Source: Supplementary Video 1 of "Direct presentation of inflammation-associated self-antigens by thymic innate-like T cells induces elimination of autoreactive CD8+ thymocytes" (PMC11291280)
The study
The authors ask how mouse CD8+ T cells become tolerant to self-antigens made by effector T cells, using GFP as a model antigen. They rebuild small thymus organoids (reaggregate thymus organ cultures) from digested fetal thymus plus chosen sorted cells.

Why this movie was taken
To watch live encounters between two added cell types. Jedi-TCRαβ CD4+CD8+ double-positive (DP) thymocytes, from mice whose T cell receptor recognises a GFP peptide on H2-Kd, carry CellTrace Violet (called green in the caption, cyan in the frames) and the calcium dye Cal-520 AM (yellow, brighter when calcium rises). GFP+ iNKT cells from thymi of IL-4–GFP reporter mice carry CellTrace Yellow (purple/magenta). Arrows in the opening frame label one cell "Jedi-DP" and one "IL4-GFP-iNKT". Single panel, confocal microscopy after overnight assembly, 1 frame per min; the printed clock (hh:mm:ss) runs from 00:28:00 to 00:51:00. No scale bar is visible; whether this is a projection is not stated for the video.

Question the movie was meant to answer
How do the labelled cells move and behave relative to each other, and does the calcium signal in the Jedi thymocyte change, and if so when and where?

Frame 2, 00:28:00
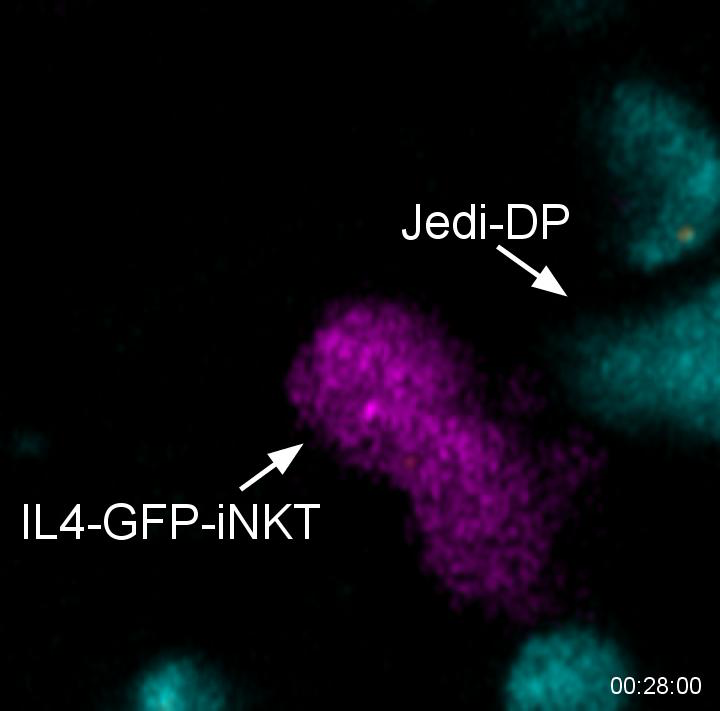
In this rebuilt thymus, immature Jedi DP thymocytes are being tested against a self-antigen made by another T cell. Jedi thymocytes carry a receptor for a GFP peptide on H2-Kd, and iNKT cells that have switched on the IL-4 reporter make GFP. If an iNKT cell displays that peptide on its own MHC class I, it could act as the presenting cell, a role usually given to thymic epithelial and dendritic cells. In thymocytes generally, receptor engagement drives PLCγ1 to make IP3, which empties ER calcium stores and opens Orai channels. Cytosolic calcium then rises within seconds to minutes, and Cal-520 in the Jedi cells should report it.

For now the Jedi cells look unstimulated. The arrowed thymocyte points a tapered end toward the iNKT cell, but a dark gap still separates their bodies, and its cytoplasm shows no clear Cal-520 signal. A single small Cal-520 spot in the thymocyte above is probably dye held in a vesicle, since cytosolic calcium would fill the cell. The iNKT cell is long and bent, with a rounded end and a fainter one, as in a crawling lymphocyte, although two touching iNKT cells could look the same. Direction of travel cannot be judged from one frame.

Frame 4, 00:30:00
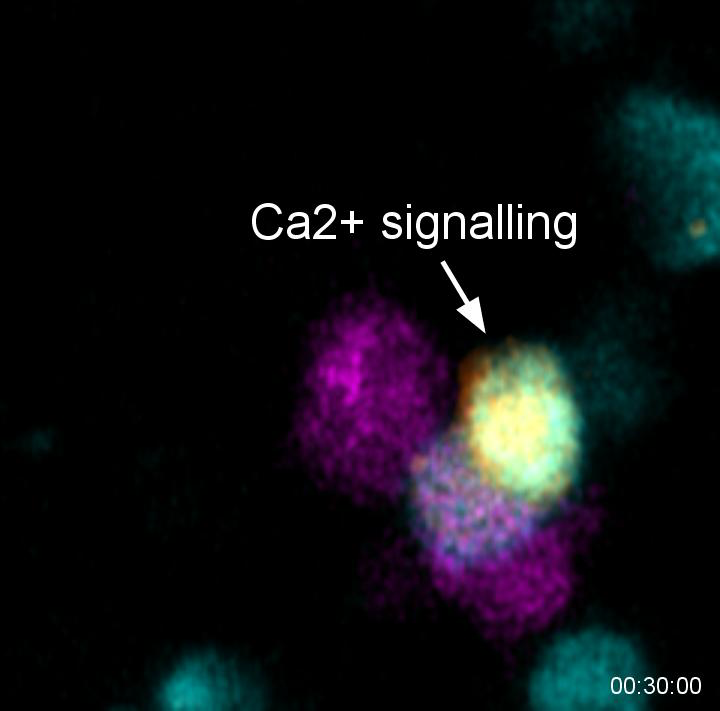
The Jedi thymocyte has very probably begun T cell receptor signalling as it meets the iNKT cell, though calcium started to rise before any contact is visible here. Cal-520 was undetectable at 28:00. At 29:00 it was diffuse and clearly above the bystanders, with a narrow gap still showing. By 30:00 it was bright throughout a thymocyte pressed against the iNKT cell, at least three times higher for the same CellTrace Violet brightness. A cell-wide rise suggests Orai entry after store release, rather than dye in a vesicle. The iNKT body alone gives no such signal, so its GFP is not the source, and neighbouring thymocytes stay dark, arguing against a field-wide effect. The early signal could reflect contact outside this plane, another unlabelled presenting cell or spontaneous activity; peptide specificity is not tested here.

If this is the arrowed thymocyte, it rounded up and advanced about one cell width in a minute. A faint thymocyte near its old position, which could be its trailing rear, leaves that identity uncertain. The iNKT cell shows two bulges, but its dye runs unbroken through the waist that a Violet-labelled cell or lobe overlaps, so one bent cell is more likely than two.

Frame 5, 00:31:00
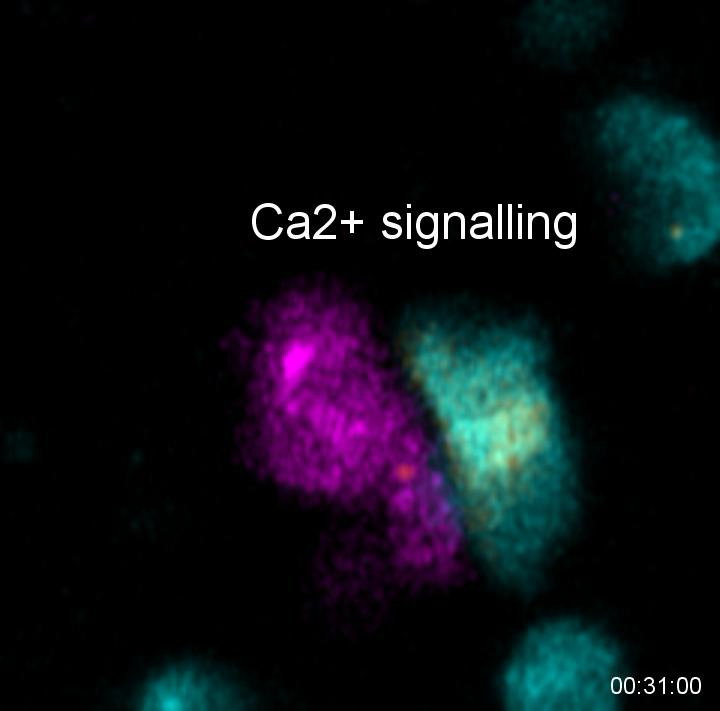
Calcium in the Jedi thymocyte has dropped from its peak but stays well above rest while the cell remains beside the iNKT cell. Cal-520 went from filling the cell to a weaker patch in the middle and a faint trace along the iNKT-facing edge. For the same CellTrace Violet brightness it fell by more than half, so dilution or a focus shift alone is unlikely, yet it is still many times the level of the dark neighbours. An initial peak of store release may be settling into a lower phase in which Orai entry partly balances SERCA and plasma-membrane calcium pumps. One-minute sampling cannot tell this from a trough in an oscillation.

The rounded contact has become a long, straight face against the iNKT side, as if the thymocyte spread along its partner; a thin dark line leaves true membrane contact unresolved. The Violet-labelled area is large and uneven, so a dimmer neighbour may overlap it.

The iNKT cell is again one continuous body with a tapering extension along that face, in keeping with a single bent cell.

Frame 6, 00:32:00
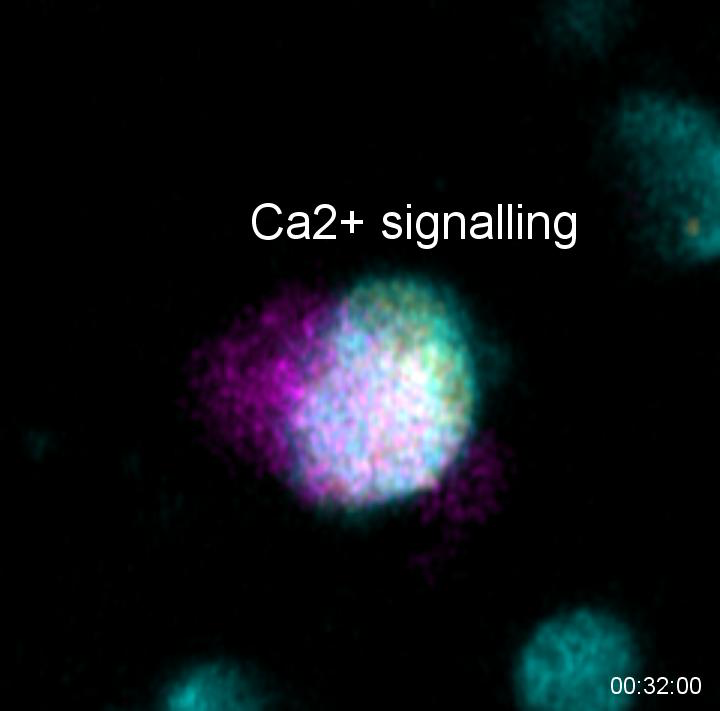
The Jedi thymocyte has stayed with its partner and climbed across it, so the encounter is deepening rather than ending. Its long flat face has rounded up, and the cell has moved more than half a cell width onto the iNKT side, against the slight opposite shift of its neighbours. CellTrace Violet and CellTrace Yellow now coincide across most of it, with iNKT signal emerging on both sides. The cells are probably stacked in depth, with close contact likely but not proven. Engulfment or wholesale dye transfer within a minute is less plausible.

Calcium is still raised throughout the thymocyte. Cal-520 tints the upper and outer region free of iNKT dye at about the same level, for its Violet brightness, as a minute earlier, while neighbours stay dark apart from the old spot. This favours continued calcium entry, with receptors still engaged. Cal-520 also fills the overlap and is stronger there: Violet plus Yellow alone would give a violet tint, and the excess remains where the image is not saturated. That could mean more calcium on the partner's side, but the overlap also covers the thick middle of the cell, so it does not locate the receptor contact.

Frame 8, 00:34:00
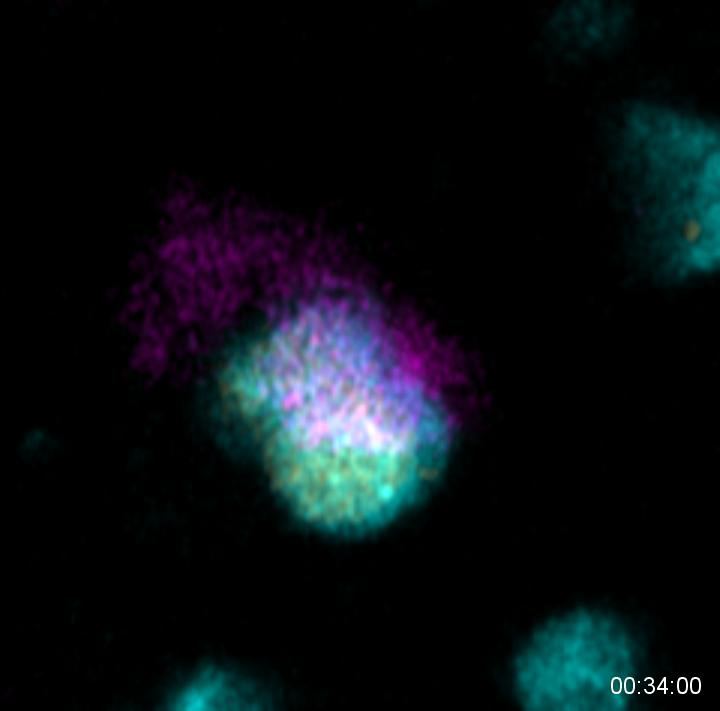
The Jedi thymocyte and its iNKT partner are holding on to each other while the contact shifts, more like a mobile synapse (kinapse) than a fixed junction. The iNKT dye, which flanked the thymocyte on its left and lower right, emerged above it by 33:00, then spread into a broad, dim sheet at upper left with a second patch on the right. The Violet-labelled mass moved much less, so the iNKT cell probably crawled over or around it, though the pair rotating in depth could look similar.

Calcium stays raised: diffuse Cal-520 fills the lower lobe, where iNKT dye is absent and cannot create the signal, while the neighbours remain dark. For the same Violet brightness the level is close to that at 31:00–33:00, so calcium has held a plateau for several minutes after the bright peak at 30:00, which favours sustained entry. The excess over the partner seen earlier has gone: overlapped and free parts now match, as expected if calcium spreads through the cytosol, so the signal does not locate the receptor contact.

A smaller left lobe also carries Cal-520, while the right rim shows mostly Violet, so a second thymocyte may be involved.

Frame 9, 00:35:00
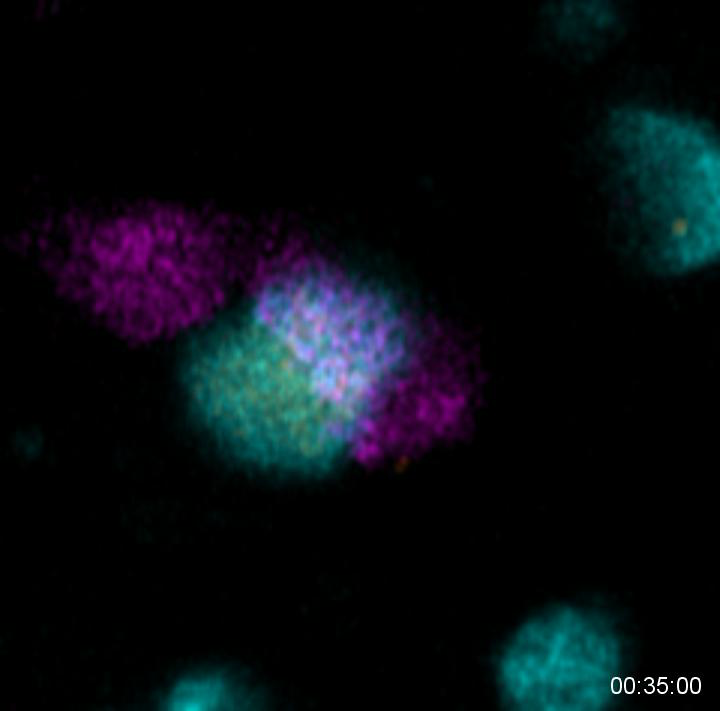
The Jedi thymocyte is still engaged and its calcium plateau holds, although the cell looks dimmer. Diffuse Cal-520 persists in the body free of iNKT dye, mainly toward the overlap, while the outer rim is mostly Violet and neighbours stay dark apart from the old spot. CellTrace Violet dimmed as well; for the same Violet brightness, Cal-520 is equal to or only slightly below the previous minute, so most of the apparent loss is focus or thickness. Calcium entry is therefore probably still balancing the pumps. The gradient could mark local entry near the partner, but Cal-520 is no stronger over the partner than beside it at equal Violet brightness, so a thinner rim explains it better.

The iNKT cell is stretching around the thymocyte. Its broad sheet has condensed into a rounder body farther left with a tapered outer end, while the other end stays against the thymocyte's right flank. A faint strand joins the two across the top, fitting one cell drawn out between two lobes; a second iNKT cell crawling away is possible but less likely. The separate left thymocyte lobe has merged into a broad body, leaving the number of Jedi cells unresolved.

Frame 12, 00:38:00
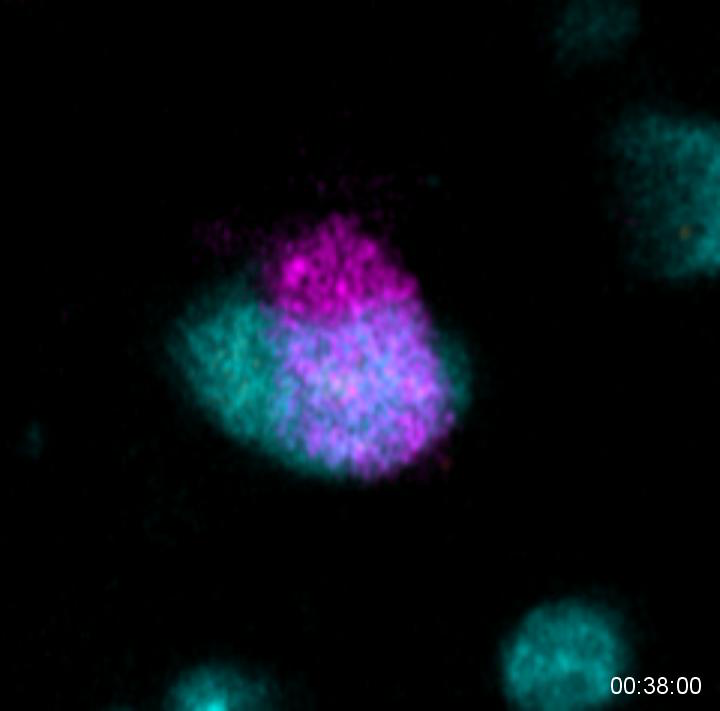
The Jedi thymocyte and its iNKT partner are still together, but the calcium response has largely ended. Diffuse Cal-520 still tinted the thymocyte at 36:00, at about half the level of 35:00 for the same Violet brightness. By 37:00 it had faded close to the level of the bystanders and it stays low at 38:00, both outside and within the overlap. CellTrace Violet remained strong at 37:00, so lost focus does not explain the fall. Contact can therefore outlast the calcium signal: productive receptor engagement has probably lapsed or been damped while adhesion holds, with pumps clearing the cytosol within about two minutes. A later pulse remains possible.

The cells are also swapping places. The thymocyte moved from lower left to right of its partner, met it along a narrow straight border at 37:00, then lay to its left and across it at 38:00. Stationary neighbours point to active crawling or rotation of the pair, fitting a mobile contact.

The iNKT lobes, still joined at 36:00, gathered into one compact body at 37:00, and its total dye signal rose rather than fell. One stretched cell has therefore retracted; no part of it was lost to a departing cell. The single compact thymocyte at 37:00 likewise favours one Jedi cell.

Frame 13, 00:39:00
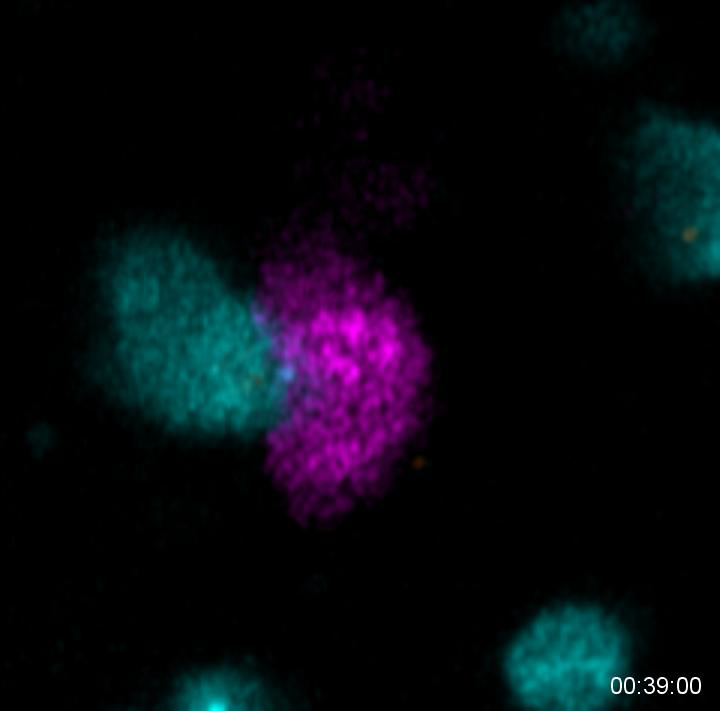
The Jedi thymocyte is sliding off its iNKT partner, and the broad overlap has shrunk to a narrow contact. In one minute its body moved more than half a cell width away while the bystanders barely moved. Its blunt end now faces outward and its narrower end still touches the iNKT cell, as in a lymphocyte crawling off with its rear attached, though it could equally be reorienting. The iNKT cell has lengthened into a crescent whose indented face cups that end, so adhesion probably persists.

With the thymocyte almost fully clear of iNKT dye, its cytoplasm shows no diffuse Cal-520 above that of bystanders, the best evidence yet that calcium is back near rest. One faint speck near the contact is too small for a cell-wide rise.

The clean separation confirms stacking in depth over engulfment or bulk dye transfer, and supports one Jedi cell. Mixed-dye spots at the border could be interlocking membrane, a small transferred fragment or optical overlap. Faint iNKT signal beyond the crescent may be a thin process or out-of-focus material.

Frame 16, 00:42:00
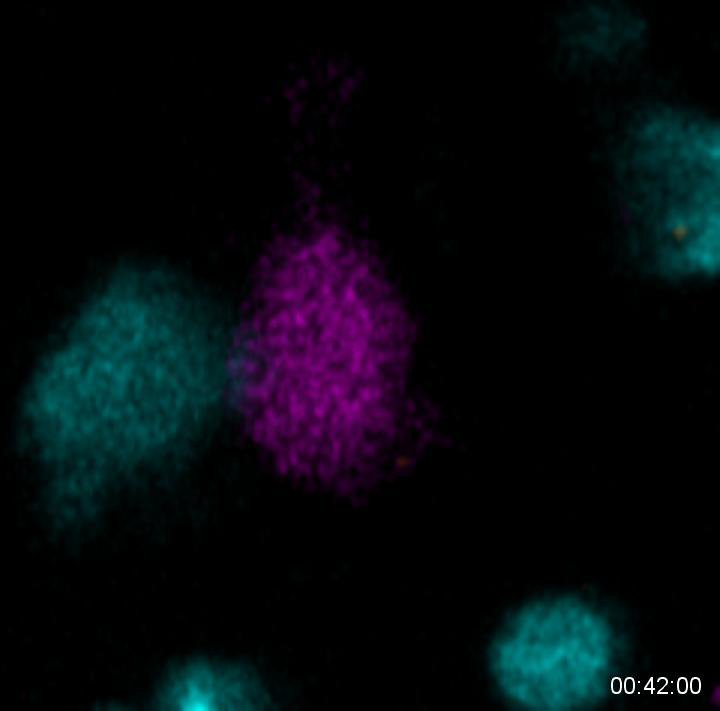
The Jedi thymocyte loosens its hold on its partner but lingers beside it with calcium near rest. By 40:00 and at 41:00 the overlap had gone and a dim band separated the bright bodies, while the thymocyte bent into a crescent with two arms reaching away from the iNKT cell. Its faint margin still came up to the iNKT edge, so a light touch may have persisted here or in another plane. By 42:00 it was compact again, with one short outward tail and a faint, narrow overlap with the iNKT cell. Competing actin-driven protrusions probably produced the arms, so I would replace "crawling off" with local probing.

No diffuse Cal-520 rise accompanies the renewed approach. The touch may be too slight to trigger enough receptors, or the cell may be temporarily less responsive.

The iNKT cell stayed put and lost its indentation, suggesting that the thymocyte had shaped it. The mixed-dye spots vanished as the bodies parted, favouring overlap or interlocking membrane over transferred material. A faint strand and outlying patch persist, strengthening the case for a thin iNKT process.

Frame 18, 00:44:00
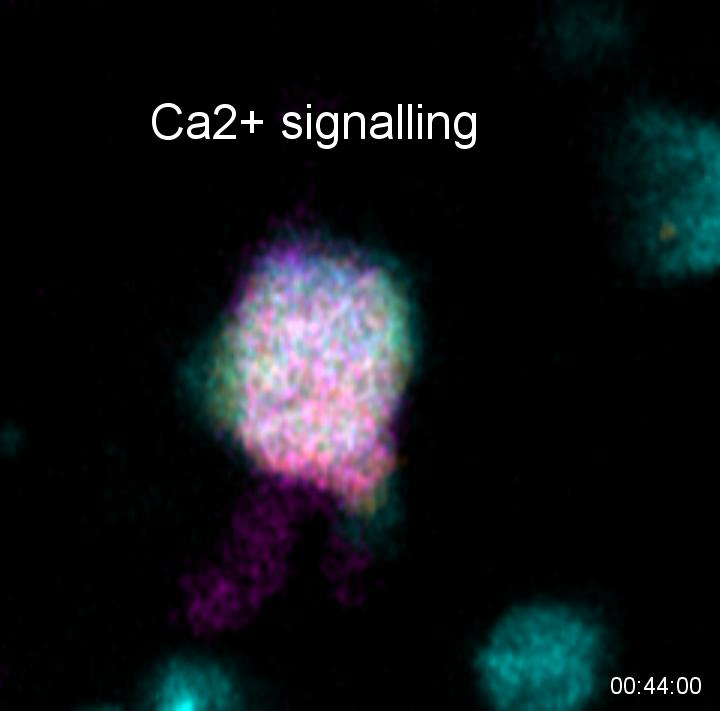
The Jedi thymocyte re-engages its iNKT partner and fires a second calcium response, so the pair's first signal was not a one-off. By 43:00 it had flattened against the iNKT cell along a straight border, its Violet-labelled content concentrated behind that face, yet Cal-520 showed only faint specks. A minute later it had climbed across the iNKT body and Cal-520 was bright. Signal tints the thymocyte's flanks where iNKT dye is scarce, and the salmon cast of the overlap needs more than Violet plus Yellow. Bystanders stay dark.

A firmer contact preceding the rise by no more than about a minute fits renewed receptor triggering, then store release and Orai entry. This weakens my suggestion that the cell was unresponsive and favours the earlier touch being too slight. Stacked cells still prevent locating where calcium began.

The iNKT cell now sends two thin arms from the opposite end as its former strand fades, probably repolarising or being deformed beneath the thymocyte.

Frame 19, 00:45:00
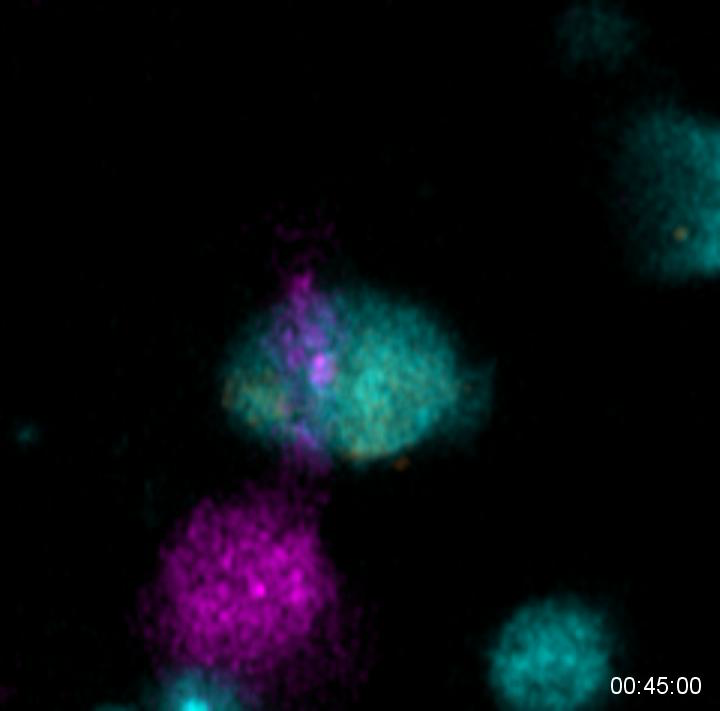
The iNKT cell is pulling away, and the Jedi thymocyte's second calcium pulse is already subsiding. Within a minute most of the iNKT dye has left the overlap and gathered in a rounded body where its larger arm reached at 44:00. This favours repolarisation over deformation: the arm was probably a leading protrusion into which actomyosin contraction drove the cell body. A second iNKT cell entering focus is less likely. A thin strand still crosses the thymocyte, probably a trailing tether held by adhesion.

Freed of most iNKT dye, the thymocyte keeps weak Cal-520 in its left lobe and lower central cytoplasm, still above the bystanders. For the same Violet brightness, Cal-520 has fallen by about half in the parts that were already free of iNKT dye, and by more across the former overlap. Calcium has therefore dropped fast without fully resetting, plausibly because fewer receptors are engaged and pumps are outpacing entry.

The strand lies between two unequal thymocyte lobes, so it may indent one cell or mark a border between two. A bright spot on it is dense iNKT dye over thymocyte Violet no brighter than beside it, so it is more likely a thick part of the strand than a transferred fragment.

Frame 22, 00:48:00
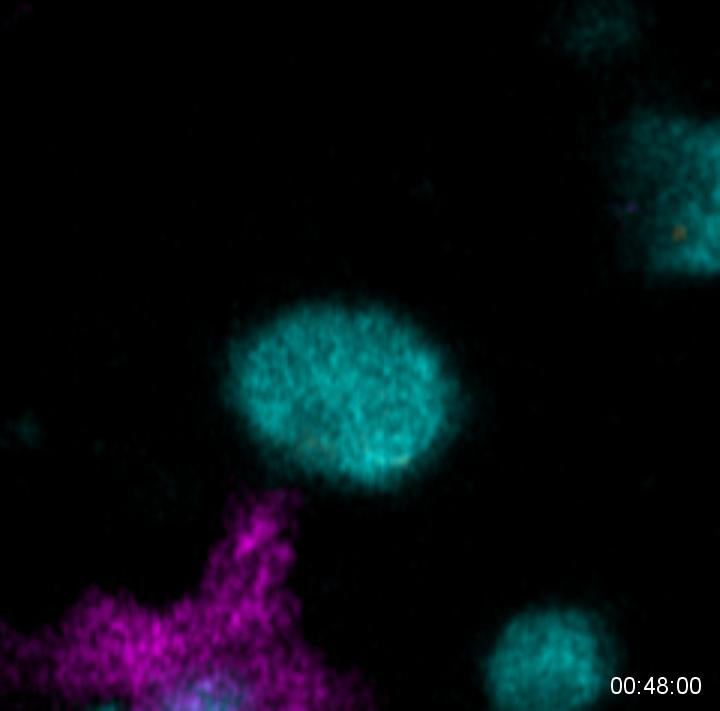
The iNKT cell draws away from the Jedi thymocyte in this plane, and the second calcium pulse ends as the contact shrinks. At 46:00 the strand still crosses the thymocyte's side, and weak Cal-520 tints its cytoplasm. By 47:00 only the strand's tip touches, and Cal-520 is at bystander level while CellTrace Violet stays strong, so lost focus does not explain the fall. A residual tether probably engages too few receptors to sustain Orai entry against the pumps. The faint specks left at 48:00 are too small for a cell-wide rise.

The iNKT cell spreads away from the thymocyte while its strand shortens into a blunt tail, as in a crawling lymphocyte retracting its rear. At 48:00 a very narrow dark gap separates tail and thymocyte, though their faint margins all but meet. The iNKT cell now overlaps another Violet-labelled cell, whose visible part shows no Cal-520 rise; the two may simply lie at different depths.

The thymocyte's lobes merge into one smooth oval, favouring one cell indented by the strand. The bright spot lay within the strand at 46:00, over the thymocyte's dim edge, and is absent from the thymocyte at 48:00, so no transferred fragment is visible on the cell.

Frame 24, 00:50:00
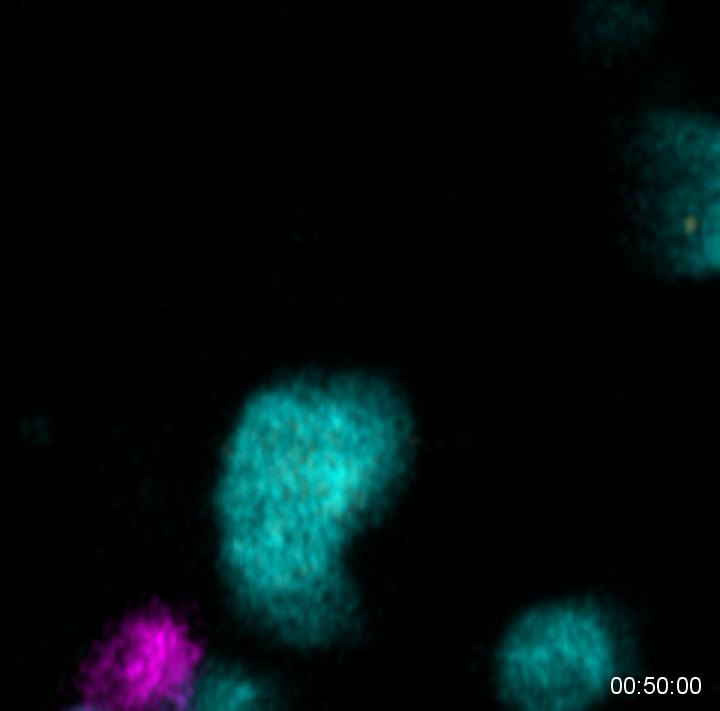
The Jedi thymocyte is moving the same way as its departing iNKT partner, while calcium stays near rest. By 49:00 it had drawn out a thin, dim protrusion that reached or nearly reached the shortening iNKT tail. A minute later its body had advanced about half a cell width, far more than the bystanders moved. Actin-driven extension followed by contraction of the cell body probably powers this step; whether the thymocyte is attracted, pulled by an unseen tether or merely crawling that way is unclear.

The iNKT cell is leaving the field: only part of it remains in view, so its full shape cannot be judged. Its tail has gone and a clear dark gap now separates the visible part from the thymocyte, which supports the tail being a retracting rear. It still abuts the other Violet-labelled cell, which shows no evident Cal-520 rise.

Cal-520 forms only faint specks at the protrusion's base at 49:00, then a sparse scatter at 50:00, mainly where CellTrace Violet also brightens. For the same Violet brightness the brightest region is slightly above 49:00 but far below either clear pulse. So renewed approach, with at most a brief touch, has not triggered a clear third pulse, consistent with signalling needing firmer contact.

